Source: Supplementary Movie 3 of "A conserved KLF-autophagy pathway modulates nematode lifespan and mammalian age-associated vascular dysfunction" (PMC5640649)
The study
The authors change the levels of Kruppel-like transcription factors (klf genes) in the nematode C. elegans and test effects on lifespan, autophagy and measures of health with age, including movement. They also study mammalian KLF4 in cells, mice and human tissue.

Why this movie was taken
It is one of six example recordings of crawling, from wild-type (N2) worms and worms overexpressing klf-3, each at 1, 5 and 9 days of age. This one is an N2 worm aged 9 days, the untreated control strain. Single panel, transmitted-light view with no fluorescent marker; the worm is dark on a white background. Other dark marks in the field are not explained by the paper. Worms were put on a fresh agar plate without bacterial food and filmed by an automated tracking system (stereomicroscope, camera and motorised motion system) at 2 images per second for 2 min, with the first 30 s discarded from the analysis. Centroid speed was measured. No clock or scale bar is shown; the file's playback timing is uncertain.

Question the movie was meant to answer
How does a wild-type worm of this age move on the plate: how much, how fast and in what manner?

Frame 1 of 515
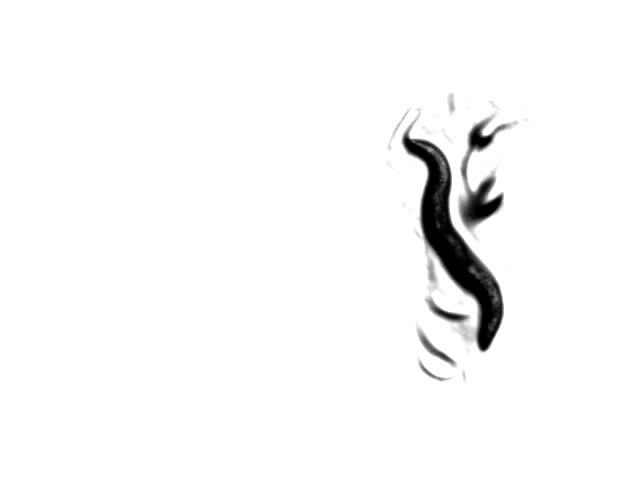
This 9-day-old wild-type adult crawls with 95 body-wall muscle cells arranged in four bands beneath its cuticle. From other work, excitatory cholinergic motor neurons contract the muscle on one side while GABAergic neurons relax the opposite side. Stretch-sensitive coupling passes each bend along the body, and pressing these bends against the agar drives the animal along its own path, forwards when the wave runs head to tail and backwards when it runs the other way. Without food, young worms typically search by mixing forward runs with reversals and turns. With age, both motor-neuron transmission and muscle sarcomeres are known to deteriorate, so crawling speed reports the combined health of nerve and muscle; this control sets the baseline for klf-3 overexpression.

Here the worm holds a shallow S with several alternating bends, so its muscles can still set up opposite curvatures along the body, and nothing suggests limpness or a rigid, straight paralysis. The finely tapered, hooked end is probably the tail, and the blunt end the head. The dense trunk reflects light absorbed by intestine and gonad. The curved marks nearby may be grooves or tracks in the agar, but they are unexplained. One still cannot show whether the wave is travelling, or which way.

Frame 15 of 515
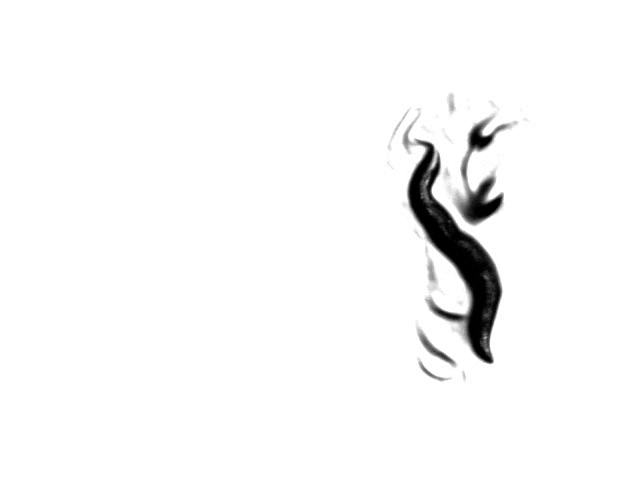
The worm is crawling slowly toward its lower end, and its bends are travelling along the body away from that end. The trailing tip is drawn around its old curve while the body as a whole advances by about 5–6% of body length. The neck bend stays almost fixed on the agar, so the front of the body threads through it, but the bend farther back slides backward by about a tenth of body length, so grip is imperfect. If the leading end is the head, as still seems likely, this is forward crawling, probably driven by B-type cholinergic motor neurons passing each bend tailward.

The leading tip first curls to one side, then swings to the other as a new bend forms behind it. This active steering supports calling it the head, although its now pointed outline keeps a reversal possible. Nerve and muscle can thus still generate and propagate a coordinated wave at day 9.

One correction: part of the hook I assigned to the tail stayed behind, so it is a mark on the agar, probably a track.

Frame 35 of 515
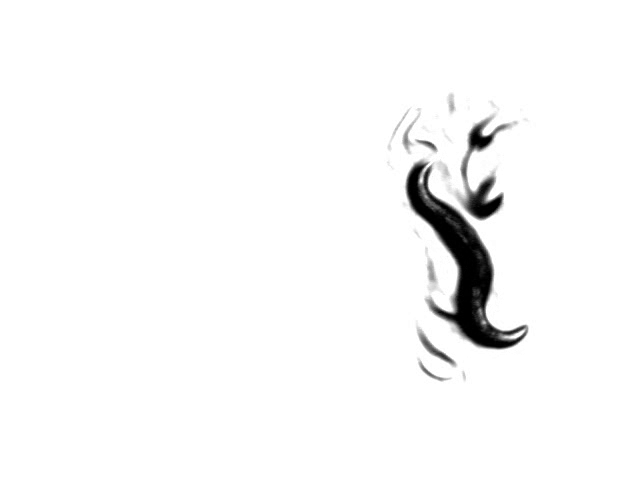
The worm keeps crawling slowly forward while its leading end makes a deep steering bend. The tip first swings across to the opposite side, then curls back sharply beside the body as a strong new bend forms just behind it. The bend is quickest midway through the interval, while the rest of the body changes gradually. Head and neck muscle on the inside of the curve must be shortening strongly, probably under head motor neurons, so this region remains flexible at day 9. Such active, independent bending, with the finely pointed opposite end passively following its curve, strengthens the head assignment.

The trailing tip has been drawn forward by less than a tenth of body length, leaving the mark it touched behind. Meanwhile, the mid-body bend has shifted toward the tail relative to the agar, so some of the wave is still lost as slip. Weak muscle force or poor grip on the agar could each explain this. The curl could begin a turn or simply be a wide head swing in the same forward run.

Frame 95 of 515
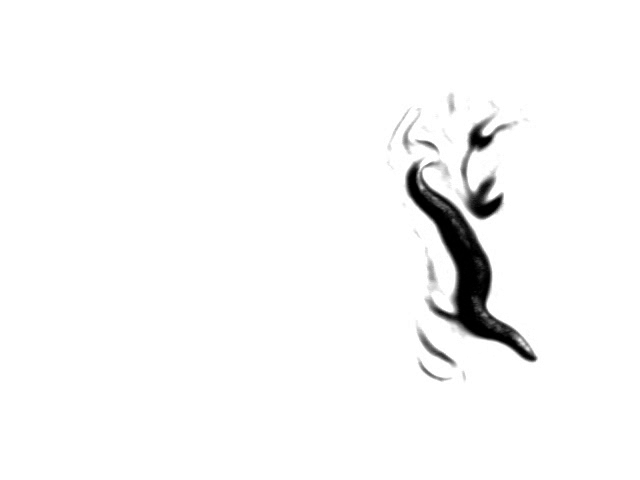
The worm has nearly stopped crawling, but its head keeps searching. The head uncurls, bends partway back, straightens, curls again, then swings to the opposite side, while the trunk holds almost the same shape and place. This resolves the earlier question: the deep curl was a head swing and did not lead to a turn.

From other work, head and neck muscles are driven largely by nerve-ring motor neurons such as SMD and RMD, and mid-body muscles by ventral cord neurons, so the head can sweep while the trunk is still. Here most swings fade before reaching mid-body. The last leaves a sharper neck bend with an opposite curve ahead of it, perhaps the start of a new wave. The tail tip draws forward only slightly, exposing more of the mark behind it, so much of the head tip's apparent advance is straightening.

The stall could be a chosen pause or weak drive or force in the ageing trunk; the continuing head movement argues against whole-body paralysis.

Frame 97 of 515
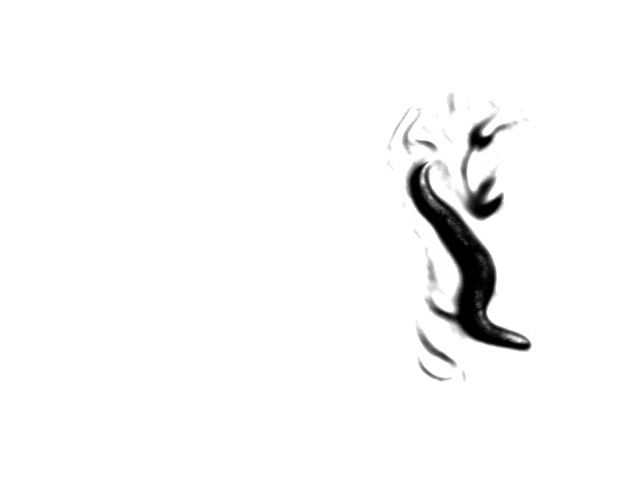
The worm has probably begun to back up, so the pause now looks like a lead-in to a reversal and not a simple failure of the trunk to move. Its tail tip slides back around its curve over the mark it had just uncovered, by a few per cent of body length. The head draws in toward the trunk and swings sideways, losing the opposite curve near its tip. The mid-body bulges further and the neck bend sharpens and shifts slightly headward, as expected if the wave now runs tail to head. The last note's suggestion that the neck bend was starting a new forward wave now looks less likely.

From other work, reversals use AVA command interneurons and A-type cholinergic motor neurons, so this backward circuit probably still works at day 9. The trunk muscle can clearly still deepen its bends. The step is small, however, and a postural contraction with little real backward travel remains possible.

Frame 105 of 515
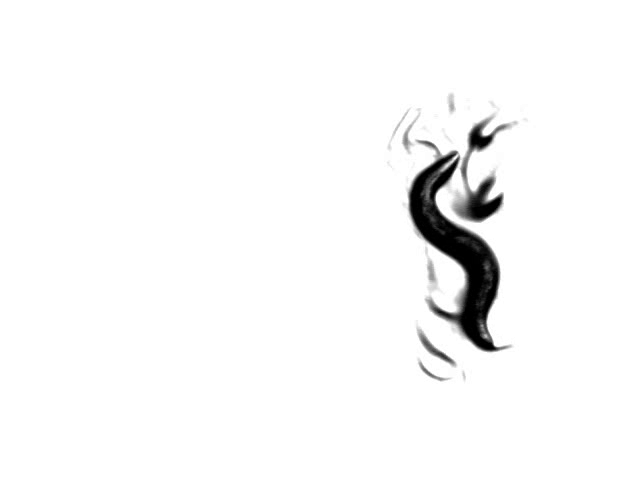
The worm is now truly reversing, which settles the last note's doubt about a postural contraction. Its tail leads around the existing curve while its head is pulled back, leaving a fine track. Both ends move about 13–15% of body length in the same direction along the body, as backward crawling requires. The mid-body bend deepens and stays within a few per cent of its place on the agar while the body passes through it, so the middle grips well. The neck bend slides headward by about 5% of body length, and the bend near the tail opens and slides by about a tenth as it enters the rear trunk. All three bends move toward the head, so the wave runs from tail to head, with more than half of it turned into backward travel.

From other work, backward crawling is driven by A-type motor neurons under AVA command [PMC5780044]; probably they still work in sequence here. The reversal covers more distance per frame than the earlier forward crawl, so the pause did not reflect a trunk too weak to move, or agar too slippery to push on. It may instead reflect low or switching command drive, or a response to something unseen. The pointed leading tip fits the tail assignment.

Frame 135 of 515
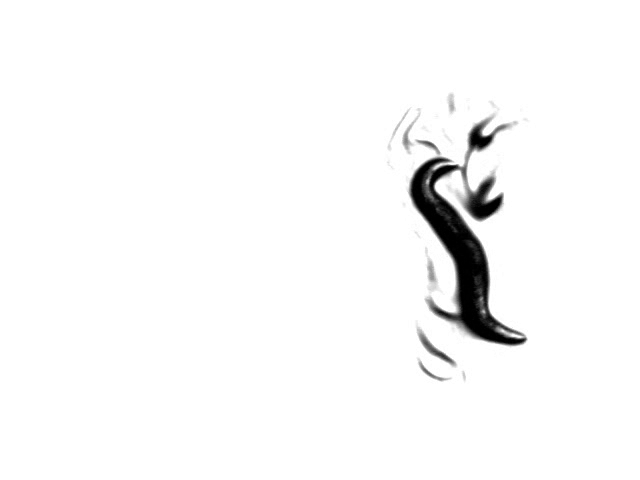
The worm has ended its brief reversal and is creeping forward again, so its command drive has probably switched from the backward to the forward circuit (AVB and B-type motor neurons, from other work). The head extends by about an eighth of body length, re-covering the track it left while backing. This took far longer than the retreat and brought no sharp turn. The tip swings repeatedly from side to side as it advances, and these swings stay local instead of becoming deep body waves.

The neck bend holds its place while the head lengthens beyond it. Meanwhile, the mid-body bend flattens and the rear bend shifts tailward and tightens, fitting a head-to-tail wave. The tail tip stays nearly still, then curls inward with little forward travel, so much of the head's gain comes from straightening behind it. Wave activity is therefore giving little whole-body displacement, perhaps through weak forward drive, shallow bends or slip. The faster reversal makes a general inability of trunk muscle less likely.

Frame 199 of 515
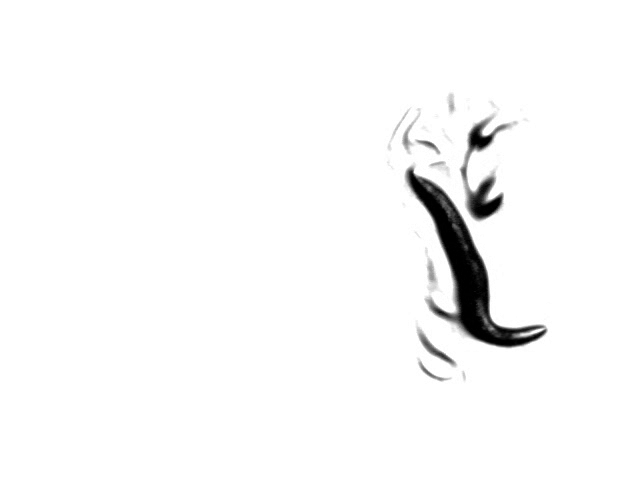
The forward circuit briefly drives a whole-body advance, then the worm stalls again. Early on, the head extends by roughly a tenth of body length, and the tail is drawn out of its hook by about 15–20%, leaving a faint trace on the agar. The tail catches up with the head extension described last time, so that effort was not all lost. Meanwhile a mid-body bend moves toward the tail, as a forward wave should, but it also moves backward over the agar, which points to slip.

Later, both ends nearly stop. The rear bend fades, leaving the back half almost straight, while the neck bend stays deep and the head tip makes only small sideways swings. No new bend replaces the one that has passed. With few opposing bends to push against the agar, the trunk gains little thrust. Head rhythm is probably failing to recruit ventral cord motor neurons, though a spontaneous pause is also possible.

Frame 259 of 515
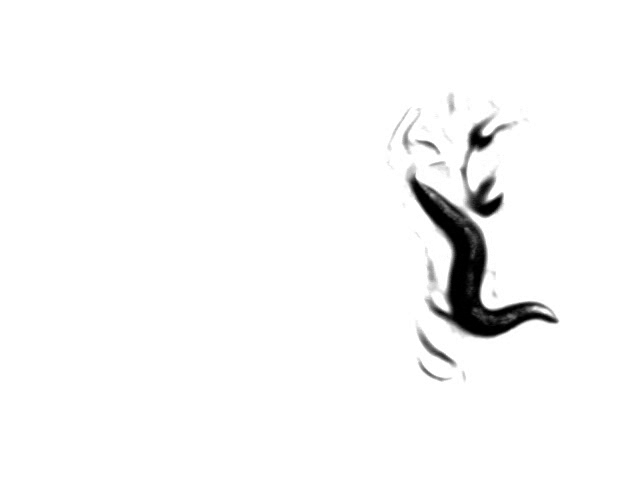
The worm stays stalled for most of this interval, then restarts the forward wave. At first only the head moves, swinging from side to side and back while the trunk holds its shape. These swings then grow larger, and the trunk joins in late and fairly quickly: the shallow mid-body bend deepens and shifts tailward, the neck bend broadens and moves slightly back, and a new opposite curve forms in the head. The body regains the alternating S that the stall had lost.

The last note's failed recruitment of the trunk was therefore intermittent. B-type motor neurons have probably been re-engaged, either by stronger head bending passed back through stretch coupling or by renewed command drive; the frames cannot separate these.

Travel remains small. The head gains about 5% of body length and the tail tip draws forward only a little, leaving a faint trace. The bends move backward over the agar as they deepen, so slip again wastes part of the wave.

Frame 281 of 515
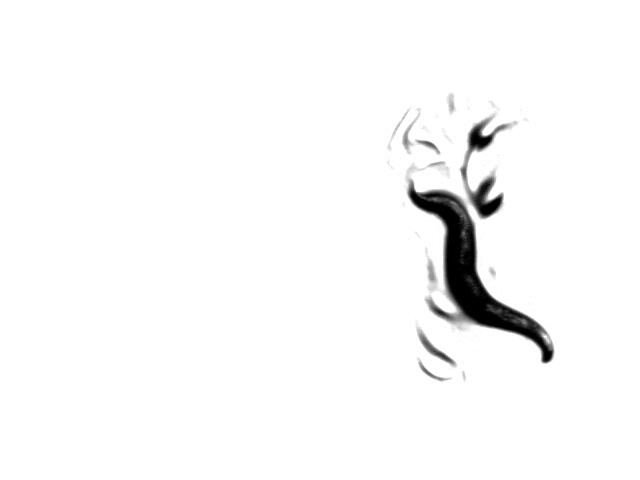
The restarted forward wave now runs the length of the worm, so its trunk is no longer failing to follow the head, yet it gains little ground. The sharp neck bend opens and shifts tailward into the mid-body, and the bend ahead of the tail moves further back and tightens. The tail tip draws slightly forward out of its old groove, and the small upturned spike beside it is probably a mark left on the agar. The head first straightens with a brief counter-swing, then curls deeply to the original side, adding a new bend at the front. Successive B-type motor neurons and their muscles are therefore probably still being recruited in order.

The bends slide backward over the agar by roughly 10% of body length, while the tail tip draws forward by about 5%, the body's centre by only about 1%, and the head moves mostly across its path. In a 1-day-old wild-type worm filmed the same way, roughly four-fifths of each wave becomes travel. Here the wave is intact but poorly converted to thrust, perhaps because of weak muscle force or poor grip; the frames cannot distinguish these.

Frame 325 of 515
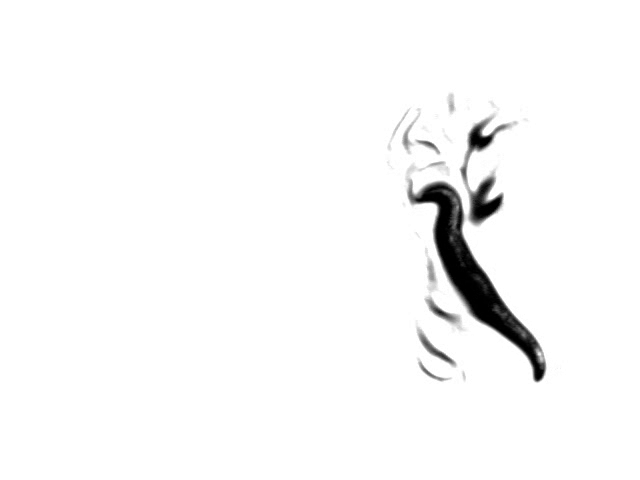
The forward wave is running out along the trunk and is not being renewed from the front, so the worm advances little and drifts toward another stall. The existing mid-body bend flattens and shifts tailward, peeling away from the agar mark it had been touching, and the bend ahead of the tail tightens. The middle of the body is left nearly straight.

The head makes about two cycles of opening and curling, fastest late on. The deep curl I called a new bend last time opened out without visibly travelling back, so it was mainly another head swing. Head motor circuits thus keep oscillating while their bends are only weakly passed to the trunk, probably through poor B-type recruitment or stretch coupling; low forward command drive would look the same.

The tail tip draws forward by under a tenth of body length, mostly early, leaving a short trace. The bend has moved further backward over the agar than this, so slip continues.

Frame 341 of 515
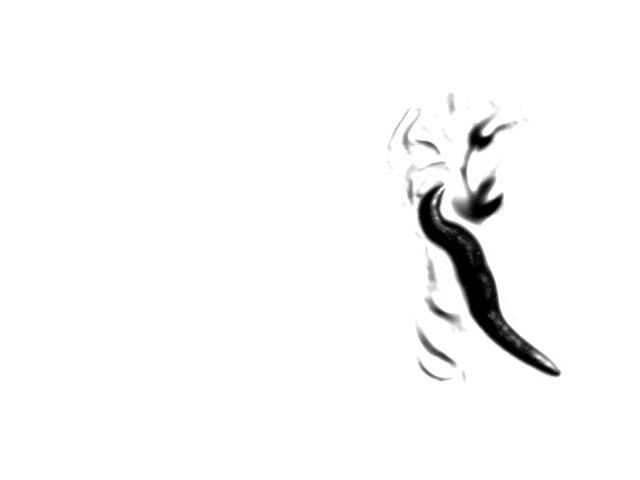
The forward circuit recovers and drives a modest advance, so the stall I expected does not happen. The head first extends slightly and then swings to the opposite side. As it swings, the tail slides quickly around its old hook by roughly a tenth of body length, leaving a fresh trace on the agar. The front of the trunk then bends more sharply behind the head, and the nearly straight middle regains curvature, so alternating bends again run along the body.

B-type motor neurons are therefore probably recruiting trunk muscle again. Because the head swing precedes the deepening front bend, stretch coupling could have carried it back, but the mid-body curve appears early, so renewed command drive is equally plausible.

The bend near the tail shifts further back over the agar, and the head's late movement is mostly sideways. The body's centre advances only about 3% of body length, so most of the tail's slide is the tail unhooking. That is still several times the pace of the previous interval, but slower than the worm's first forward crawl.

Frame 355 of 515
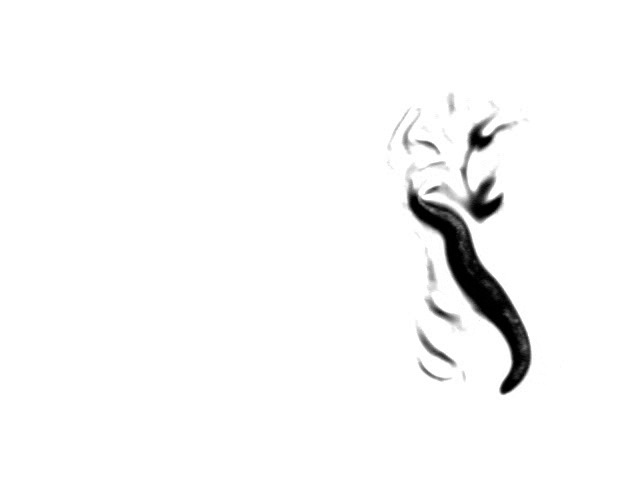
The forward wave continues, and this head swing starts to pass back through the neck instead of fading at the tip. The tip first curls quickly to the opposite side. Over the following frames the curl deepens and broadens back through the neck, though it does not yet reach the mid-body, while the older bend of opposite sign moves tailward and ends just behind mid-body. This order suggests that successive B-type motor neurons are recruiting their muscles, with head bending seeding the wave. It fits stretch coupling, although renewed command drive could act alongside it or produce the same order.

Conversion to travel is still poor. The mid-body bend slides back over the agar by roughly a quarter of body length, while the body's centre gains only 1–2%. The rear trunk shifts sideways, and the head moves mostly across its path. The tail draws out of its hook by perhaps a tenth of body length, leaving a thin curved trace where it probably lay. The nervous system can thus keep a coordinated rhythm going here, so lost speed in this cycle reflects slip more than missing wave propagation.

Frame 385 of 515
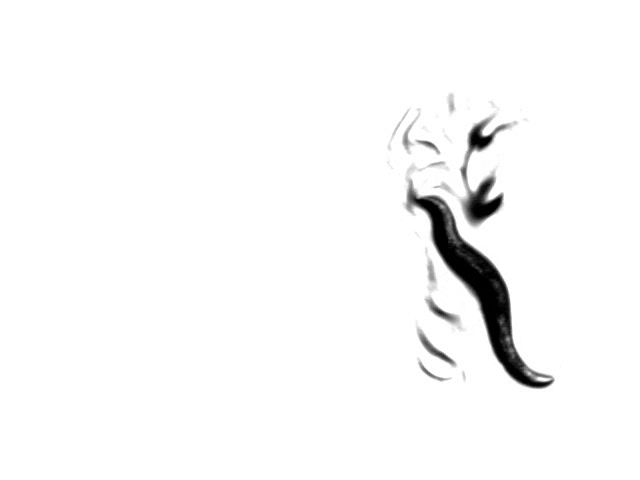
The worm completes the next half-cycle of its forward wave: the head bend formed last time travels back into the mid-body, and the head then bends to the opposite side. This strengthens the view that head bending is being passed along the trunk, probably by successive B-type motor neurons and stretch coupling. The timing is uneven. The head uncurls and extends by about 5% of body length, almost holds still, then curls quickly and deeply the other way, restoring a full alternating S. Dorsal and ventral head muscle can therefore still alternate strongly, although something delays the switch, perhaps slow head drive.

The travelling bend slides back over the agar by roughly a third of body length, and the older bend behind it by about a sixth, while the body's centre gains only about 1%. The tail draws out of its hook by less than a tenth, uncovering a dark mark where it lay. Because most of the wave is lost as slip, a near-complete half-cycle of nerve and muscle activity buys little travel, and centroid speed would understate the remaining coordination.

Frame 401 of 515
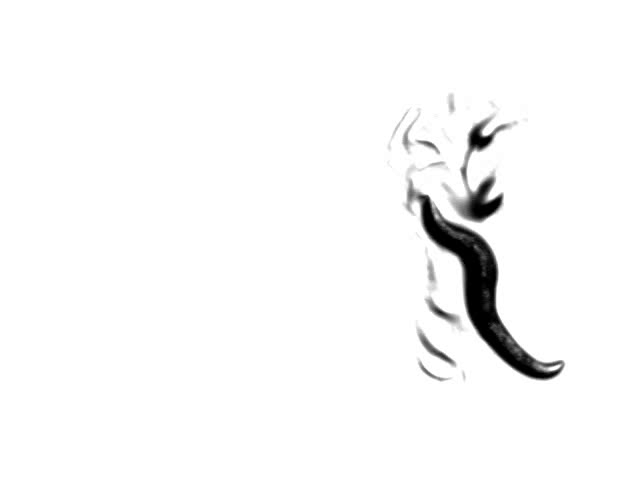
The forward wave keeps travelling along the trunk, but the head fails to add the next alternating bend. The neck bend formed last time moves back into the front trunk, the mid-body bend behind it shifts tailward and sharpens, and the hook at the tail opens as the oldest bend leaves the body. Successive motor neurons and muscles are therefore probably still being recruited in order.

The head uncurls quickly and swings to the opposite side, then fairly quickly curls back to its original side before that opposite bend reaches the trunk. The front is left in one long, same-sided curve. Head motor neurons probably switched sides too early for stretch coupling to carry the bend back, so the passing of head swings seen in the last two cycles is not consistent.

The bends slide back over the agar by roughly 15–20% of body length, while the tail tip draws forward only about 5% and the head's net gain is largely sideways. Slip still absorbs most of the wave.

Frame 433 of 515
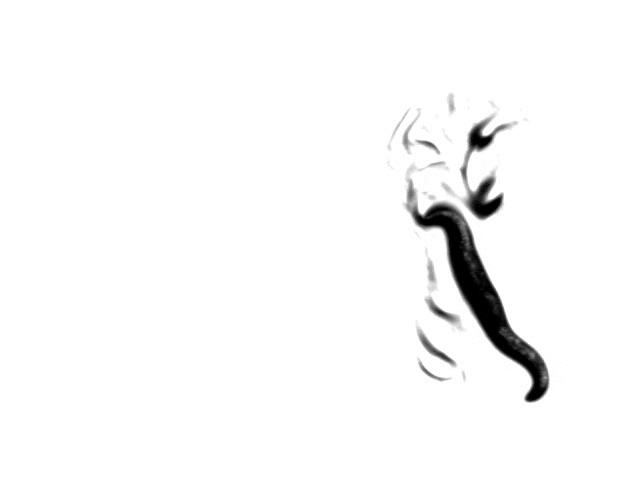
The worm restores the alternation it missed last time, and the forward wave keeps running out toward the tail. The head first repeats its abortive opposite swing, then curls more deeply to the original side, and only after that switches across into a sustained opposite bend. As it switches, the deepened neck curve shifts back into the front trunk and the rear bend moves tailward and tightens around the tail. This order fits stretch coupling handing on a bend that is held long enough, supporting the idea that brief swings end too soon to be passed back, although a change in head motor drive would look similar.

The mid-trunk straightens as the rear bend passes, leaving little there to push against the agar. The rear bend slides backward by about a sixth of body length and the neck curve by less than a tenth, while the body's centre gains only 2–3%. The tail tip mainly shifts sideways into a new hook and the head moves largely across its path. Coordination has improved, but thrust has not; weak muscle force or poor grip remains possible.

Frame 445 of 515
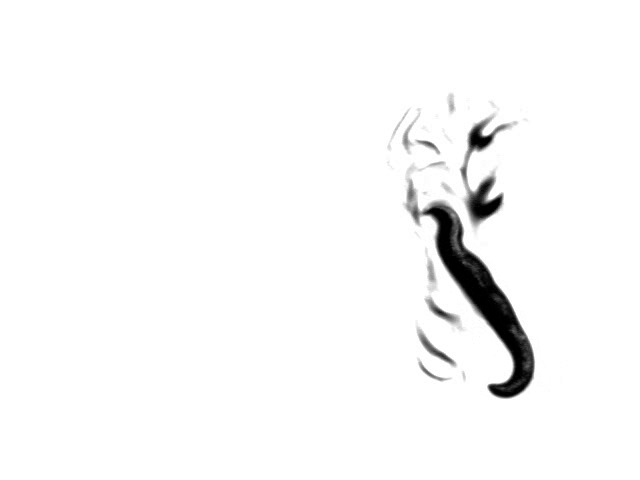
The forward wave continues, and the head bend that the worm held last time now passes into the neck instead of being abandoned. The head curls steadily further to the same side, a little faster at first, and its bend broadens backward. Head muscle on that side is therefore probably staying contracted long enough for the neck to be recruited, which supports the idea that only sustained swings are handed on.

Farther back, the opposite-sided neck bend flattens while a same-sided curve sharpens in the rear trunk, just ahead of the tail bend. The nearly straight trunk thus regains some curvature. This fits B-type motor neurons relaying the bend tailward, but no single peak can be followed clearly through the thick mid-body, so separate local contraction is possible.

The tail tip pulls only a few per cent of body length from its mark, while the head moves about 15%, mostly sideways. Yet the body's centre advances by about 2.5% of body length in only 12 frames, two to three times the pace of the previous interval, so the stronger bending is beginning to yield somewhat better travel.

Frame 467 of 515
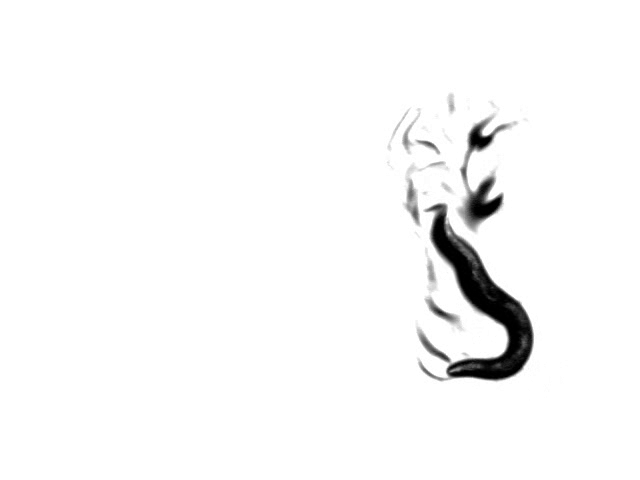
The forward wave now carries the held head bend into the front trunk, so this swing does recruit the body. The bend broadens as it travels, ending well behind the head, while an opposite curve strengthens in the mid-body just behind it. A continuous spread from head to neck to trunk fits stretch-coupled relay by B-type motor neurons and makes the separate local contraction raised last time less likely, at least in the front half.

The head also makes a smaller rhythm on top of this: it opens, curls briefly inward, then straightens and extends. That short curl fades without disturbing the trunk bend, again suggesting that only sustained contractions are handed on.

The head reaches almost 20% of body length, largely across the old trunk axis, so the worm may be starting a gradual turn. The bend slips back by roughly a tenth of body length, while the tail tip is drawn around its hook by about 5% and the body's centre advances about 3%. Much of the head's gain is still reshaping, but the steadier forward progress of the last interval continues.

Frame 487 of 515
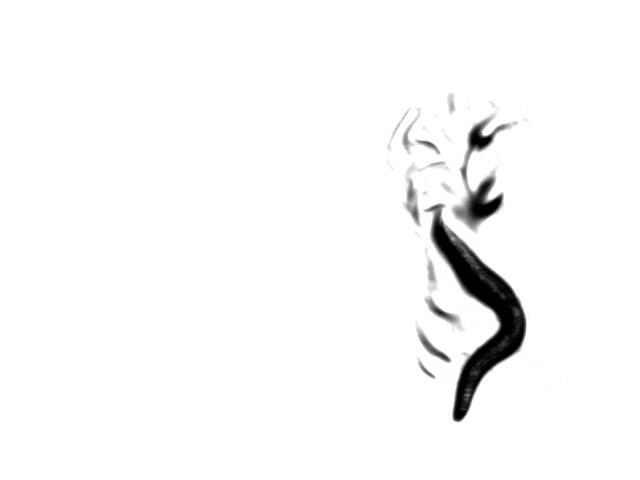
The worm switches its head to the opposite side and passes the previous bend further back, so alternating curvature returns to the front half. The head first makes another brief inward curl, which fades, then swings across quickly and bends the neck the opposite way, carrying its tip about a fifth of body length before almost stopping. Head muscle on the formerly stretched side is probably now contracting while the other side relaxes, so this antagonistic switch can still be fast at day 9. As it swings, the head wipes away part of an older curved mark, which supports reading these marks as tracks on the agar surface.

The large front bend opens as it moves tailward into the mid-body, and the opposite curve behind it flattens, leaving the rear half straighter. This fits continued B-type relay, although rear bending is weak. The head now points back along its earlier heading, so the turn I suggested looks more like a wide swing.

The bend slips back by about 15% of body length, more than in the previous interval, while the body's centre advances about 3% and the tail a few per cent. Most of the head's movement is therefore reshaping, although slow forward progress is kept up.

